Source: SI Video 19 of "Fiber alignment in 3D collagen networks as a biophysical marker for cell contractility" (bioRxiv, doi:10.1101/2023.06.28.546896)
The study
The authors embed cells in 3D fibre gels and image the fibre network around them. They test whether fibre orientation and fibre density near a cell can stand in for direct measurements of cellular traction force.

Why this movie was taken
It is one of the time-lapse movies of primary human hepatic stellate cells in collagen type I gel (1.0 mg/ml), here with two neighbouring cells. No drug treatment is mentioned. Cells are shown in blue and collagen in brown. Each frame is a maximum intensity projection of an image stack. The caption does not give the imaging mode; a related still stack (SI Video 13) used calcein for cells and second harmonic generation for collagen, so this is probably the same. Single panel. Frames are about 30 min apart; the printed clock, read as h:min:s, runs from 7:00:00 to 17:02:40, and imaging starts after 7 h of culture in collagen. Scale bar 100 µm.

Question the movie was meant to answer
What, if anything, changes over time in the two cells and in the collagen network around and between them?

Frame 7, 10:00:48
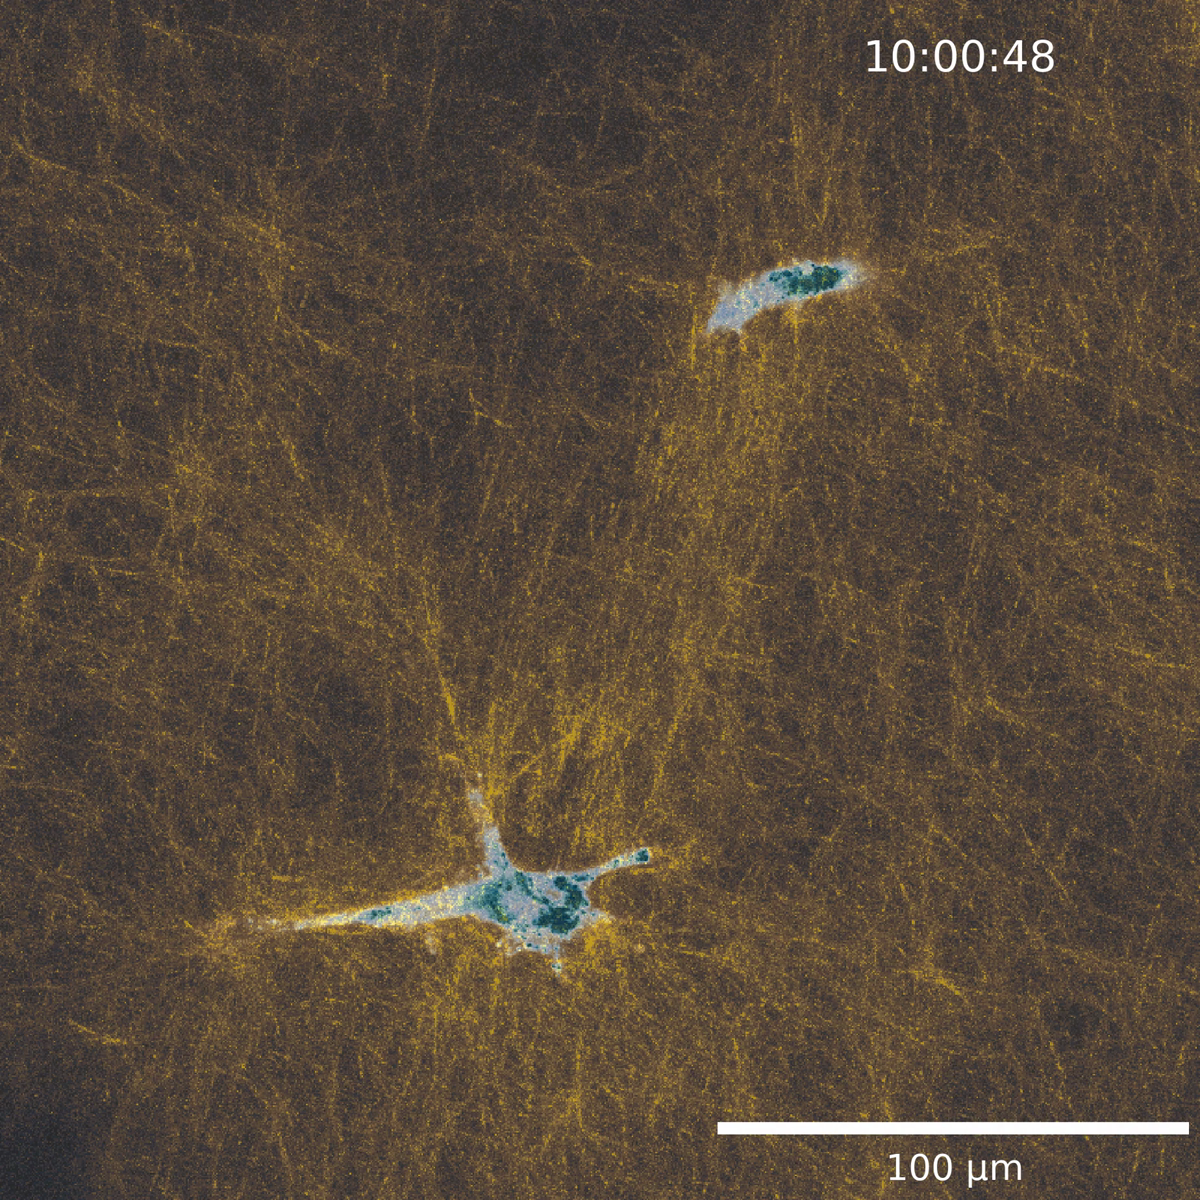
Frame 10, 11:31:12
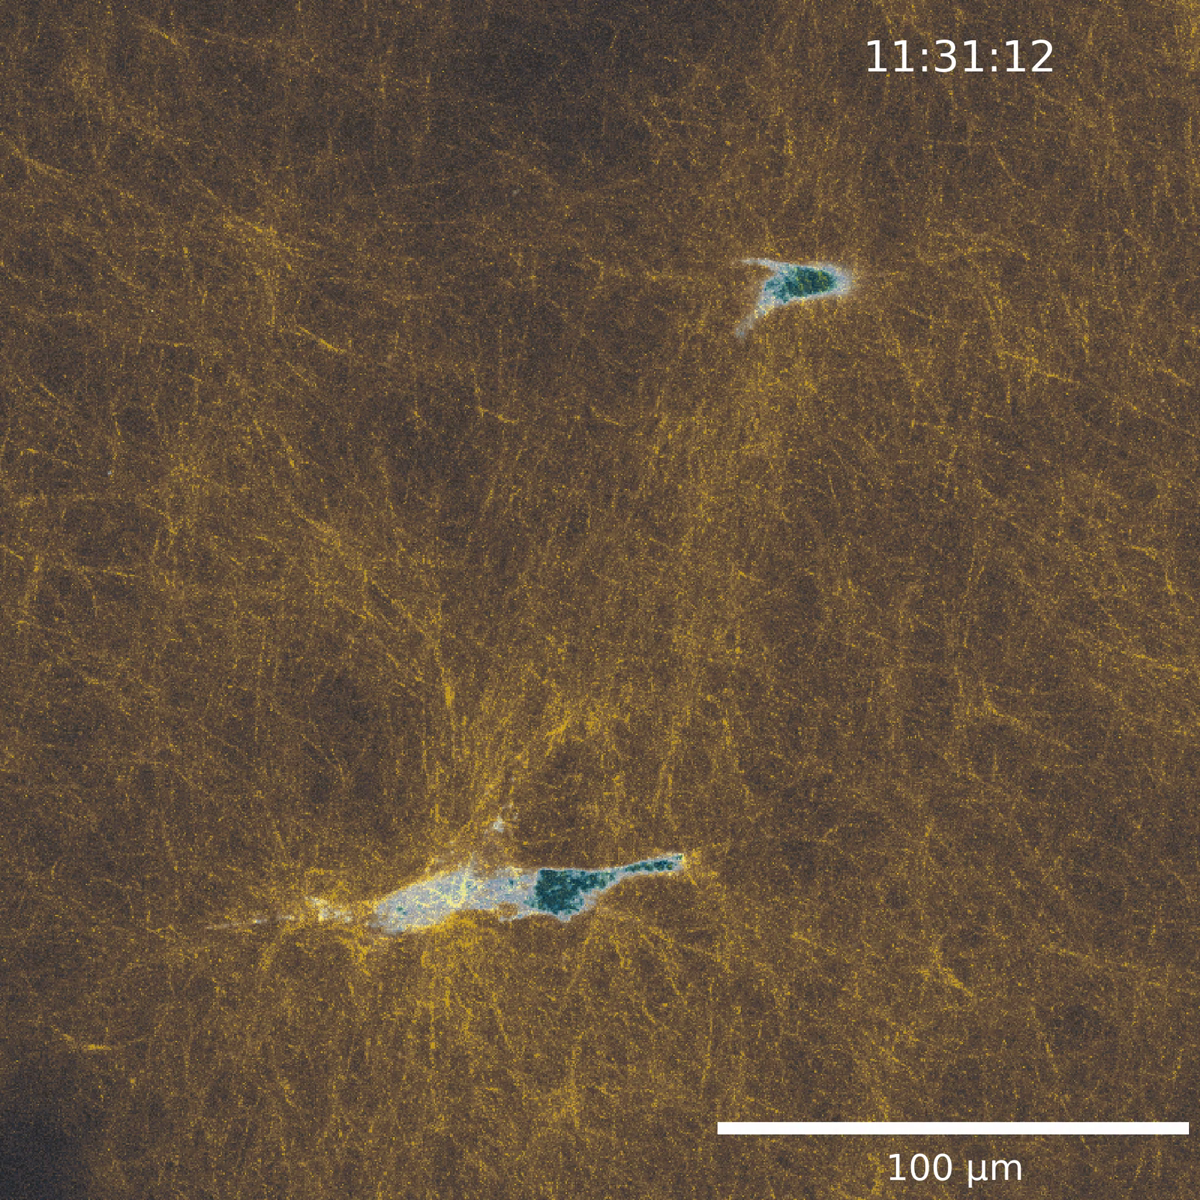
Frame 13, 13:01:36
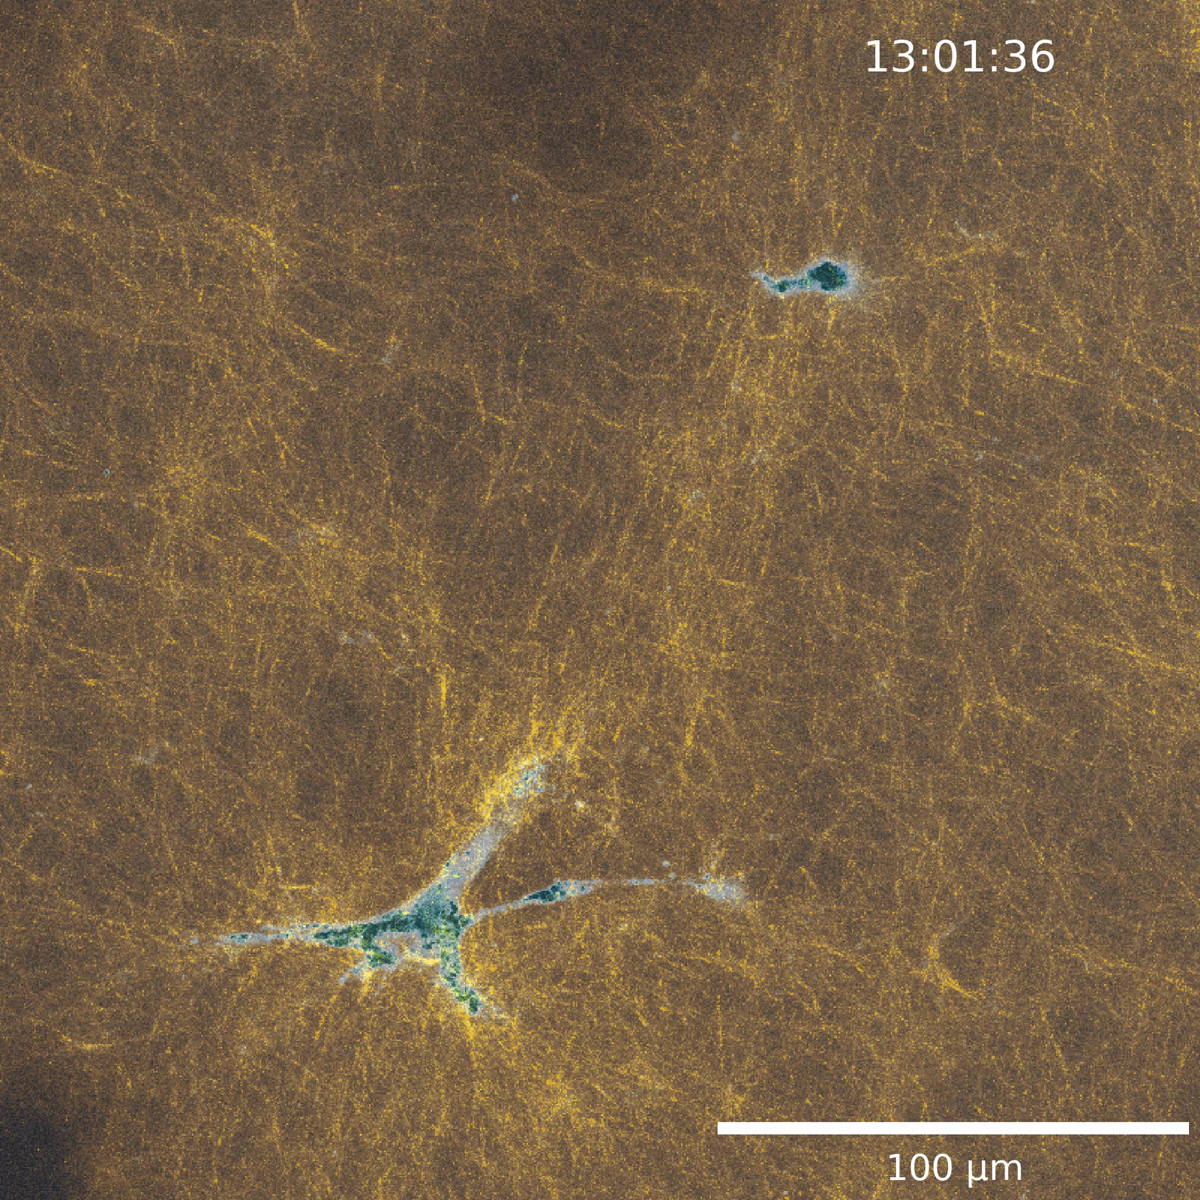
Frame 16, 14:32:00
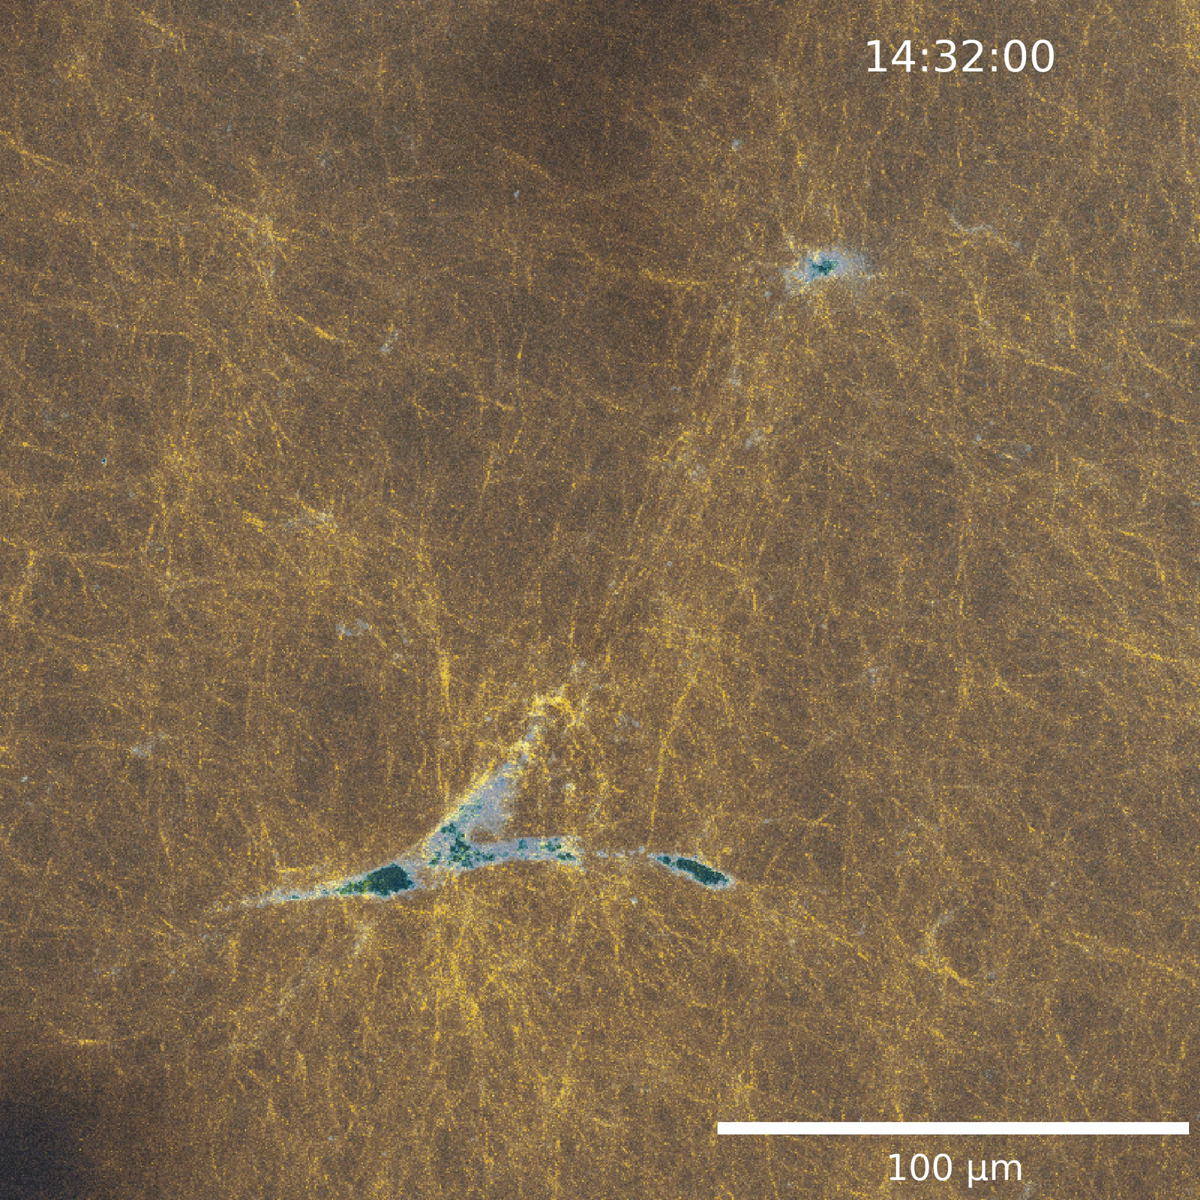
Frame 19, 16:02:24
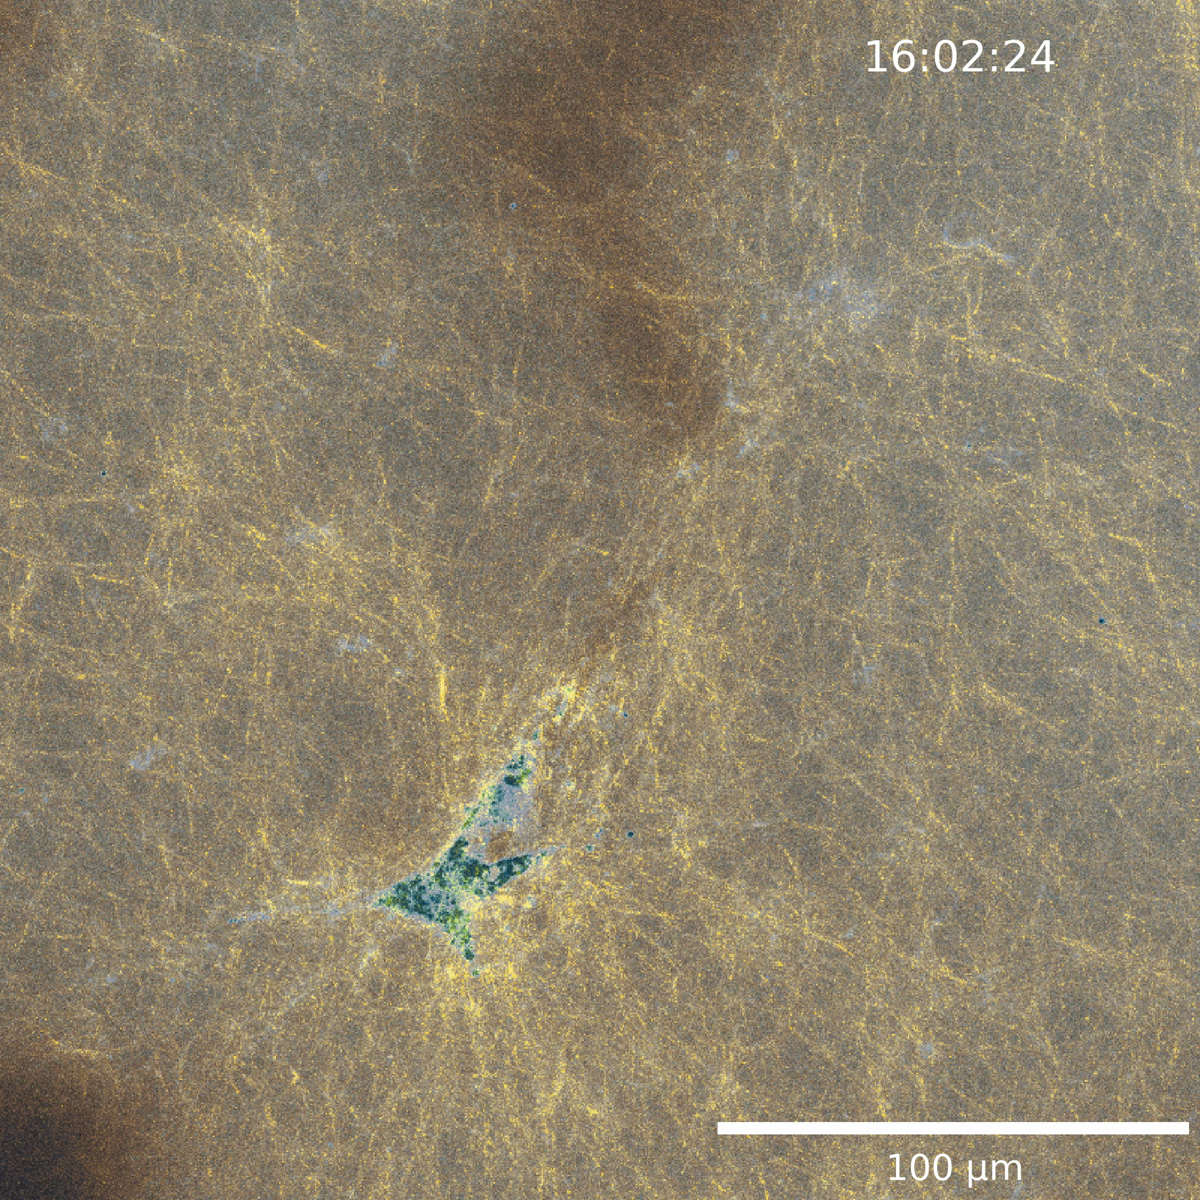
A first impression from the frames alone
Limbs of one cell differ in how much collagen they gather: the long side limb lasts about 6 h but leaves almost no collagen mark. Seen: the side limb appears by 10:00, lengthens, carries a compact bright body at its end and withdraws by about 16:02-16:32. At most a small bright spot sits at its tip, with no lasting fan, sheath or dense track. The dim, broad lobe at the opposite end gathers a strong fan by 11:31-12:01, and the arm toward the neighbour is sheathed in collagen within about an hour. Inference: protrusions of similar length may be mechanically different, some pulling and some only probing or carrying cytoplasm, and the brightest end is not the one gathering most matrix. This bears on the study because cell shape would then predict traction poorly, whereas fibre density would separate the two kinds of limb. A different depth or sparser local gel could also explain it.

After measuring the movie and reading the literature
A long cell limb leaves no lasting collagen mark
One long side limb of one liver stellate cell had a bright collagen patch at its tip for only about an hour and left no lasting mark, but the patch began to form before the limb was visible, so the movie cannot say whether this limb pulled on the gel or merely grew into gel already being drawn in.

A hepatic stellate cell in collagen grew a long side limb at about 10:00 and withdrew it some six hours later. The first reader saw only a small bright spot at its tip and no lasting mark, unlike the opposite lobe and the arm toward the neighbour, and inferred that limbs may be mechanically different. This concerns one limb of one cell.

The limb's history and the missing mark are right. Its tip was brighter than 95% of random sites in 3 of 12 frames, against 6 of 8 for the left limb and 5 of 6 for the arm, so the bright period is shorter. But its peak (2.26) is close to theirs (2.3-2.7), and its rise over the earlier gel exceeds the arm's, because the arm grew along a track that was already dense. The lobe's fan region was also bright from the first frame. Much of the contrast between limbs was therefore there before the limbs.

Did the limb pull? Gel ahead of it moved about 6 um toward the cell by frame 8, back out by frames 14-15, and partly in again at withdrawal. This looks like pull, release, pull, but three measurements speak against crediting the limb. About 4 um of the inward motion came before frame 6, while the limb is first seen at frame 7. The bright patch was already forming at frames 5-6. And motion near the tip exceeded motion farther out only before the limb appeared, not in its first hour. The motion is broad, so the whole cell, or gel around it, may be responsible. Pulling by the limb is not excluded, since forward motion at 6->7 was above random sites, but it is not shown. The arm and left limb do not clearly pass this motion test either.

Depth is a further doubt. In the 3D render the limb's end body looks like a cut face at the top of the stack, so late collagen around it may be missing from the projection. Fading also occurs at other limbs of this cell, while in the one other cell measured a strand persisted after a limb withdrew.

A hint that arm and side limb trade load (r=-0.68) was found after looking and comes close to chance values in the other cell.

The paper warns that centre-based orientation averages over protrusions but shows no limb-by-limb analysis in the parts I opened. Pseudopods pulling collagen and gel moving out and in with protrusion extension and retraction are known. What remains is a modest description of one limb, and a caution: brightness at a limb tip needs the earlier gel at that place as its reference. Raw z stacks and a force-free reference would decide the rest.

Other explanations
1. Limbs of different mechanical type, the first reader's inference: about 20%. For: bright in 3 of 12 frames versus 6 of 8 and 5 of 6; no fan or sheath; no tip-centred pulling shown while present. Against: similar peak; the arm and lobe sites were already dense. The arm ROI itself shows above-null inward motion in only 1 step (11->12) and outward motion beyond null in 4 later steps, and the left limb exceeds null inward in only 2 of 10 steps, so the supposed pulling limbs do not clearly pass either.
2. Depth or cropping: about 20% as main cause, perhaps 50% as contributor. For: in SI Video 17 the end body shows a dark core with no fibres in front, like a cut face at the top of the stack (inferred from rendering). Against: a strong patch at the same tip in frames 8-10.
3. Brief pull followed by release, or pushing: about 10%. For: inward then outward motion ahead of the limb. Against: two thirds of the inward motion precedes the limb and the motion is broad, mostly without excess near the tip.
4. Display artefact: unlikely for frames 6-12. The background greys at frames 17-18, and the frame-13 dip may include calcein haze.

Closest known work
Nearest: PMC2764386 (opened, passages), ocular fibroblasts in 3D collagen: protrusions extend and retract, individual pseudopods pull fibres toward the body. Same: time-lapse of protrusions and fibres in collagen. Differs: fibre displacement in the different protrusion phases was not examined in detail, by the authors' own statement.
PMC6946139 (opened, passages): endothelial sprouts; beads move away during extension and toward the protrusion during the main retraction; outward incremental motion may be reduced pulling. Similar sign pattern; but here the motion is not shown to be tip-centred.
PMC6472805 (opened, passages): filopodial forces accumulate collagen, part plastic, part elastic; whole-cell measure.
PMC7374753 (opened, passages): angled twines on suspended fibres apply force only briefly, wider protrusions pull.
PMC5635002, PMC5668372 (abstracts only).
Left as new: only a per-limb description of one stellate cell.

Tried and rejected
(a) My own first reading, that the side limb pulled at birth and later let go: withdrawn as a conclusion, because 4.0 of 6.2 um of inward motion and part of the patch precede the limb and the near-minus-far test does not support it. (b) No collagen at the tip: rejected by frames 8-10. (c) Lobe creates the fan: mostly rejected, present from frame 1. (d) Lasting mark separates limb types within this cell: rejected, other sites fade too; in Video 18 a strand does persist. (e) Reciprocal limbs as established: not accepted. (f) End body as a shed fragment: not supported, a thread is visible in frames 13-14 and it rejoins by frames 17-18. (g) Tracking the Video 18 upper limb tip automatically: failed, it locked onto the cell body.

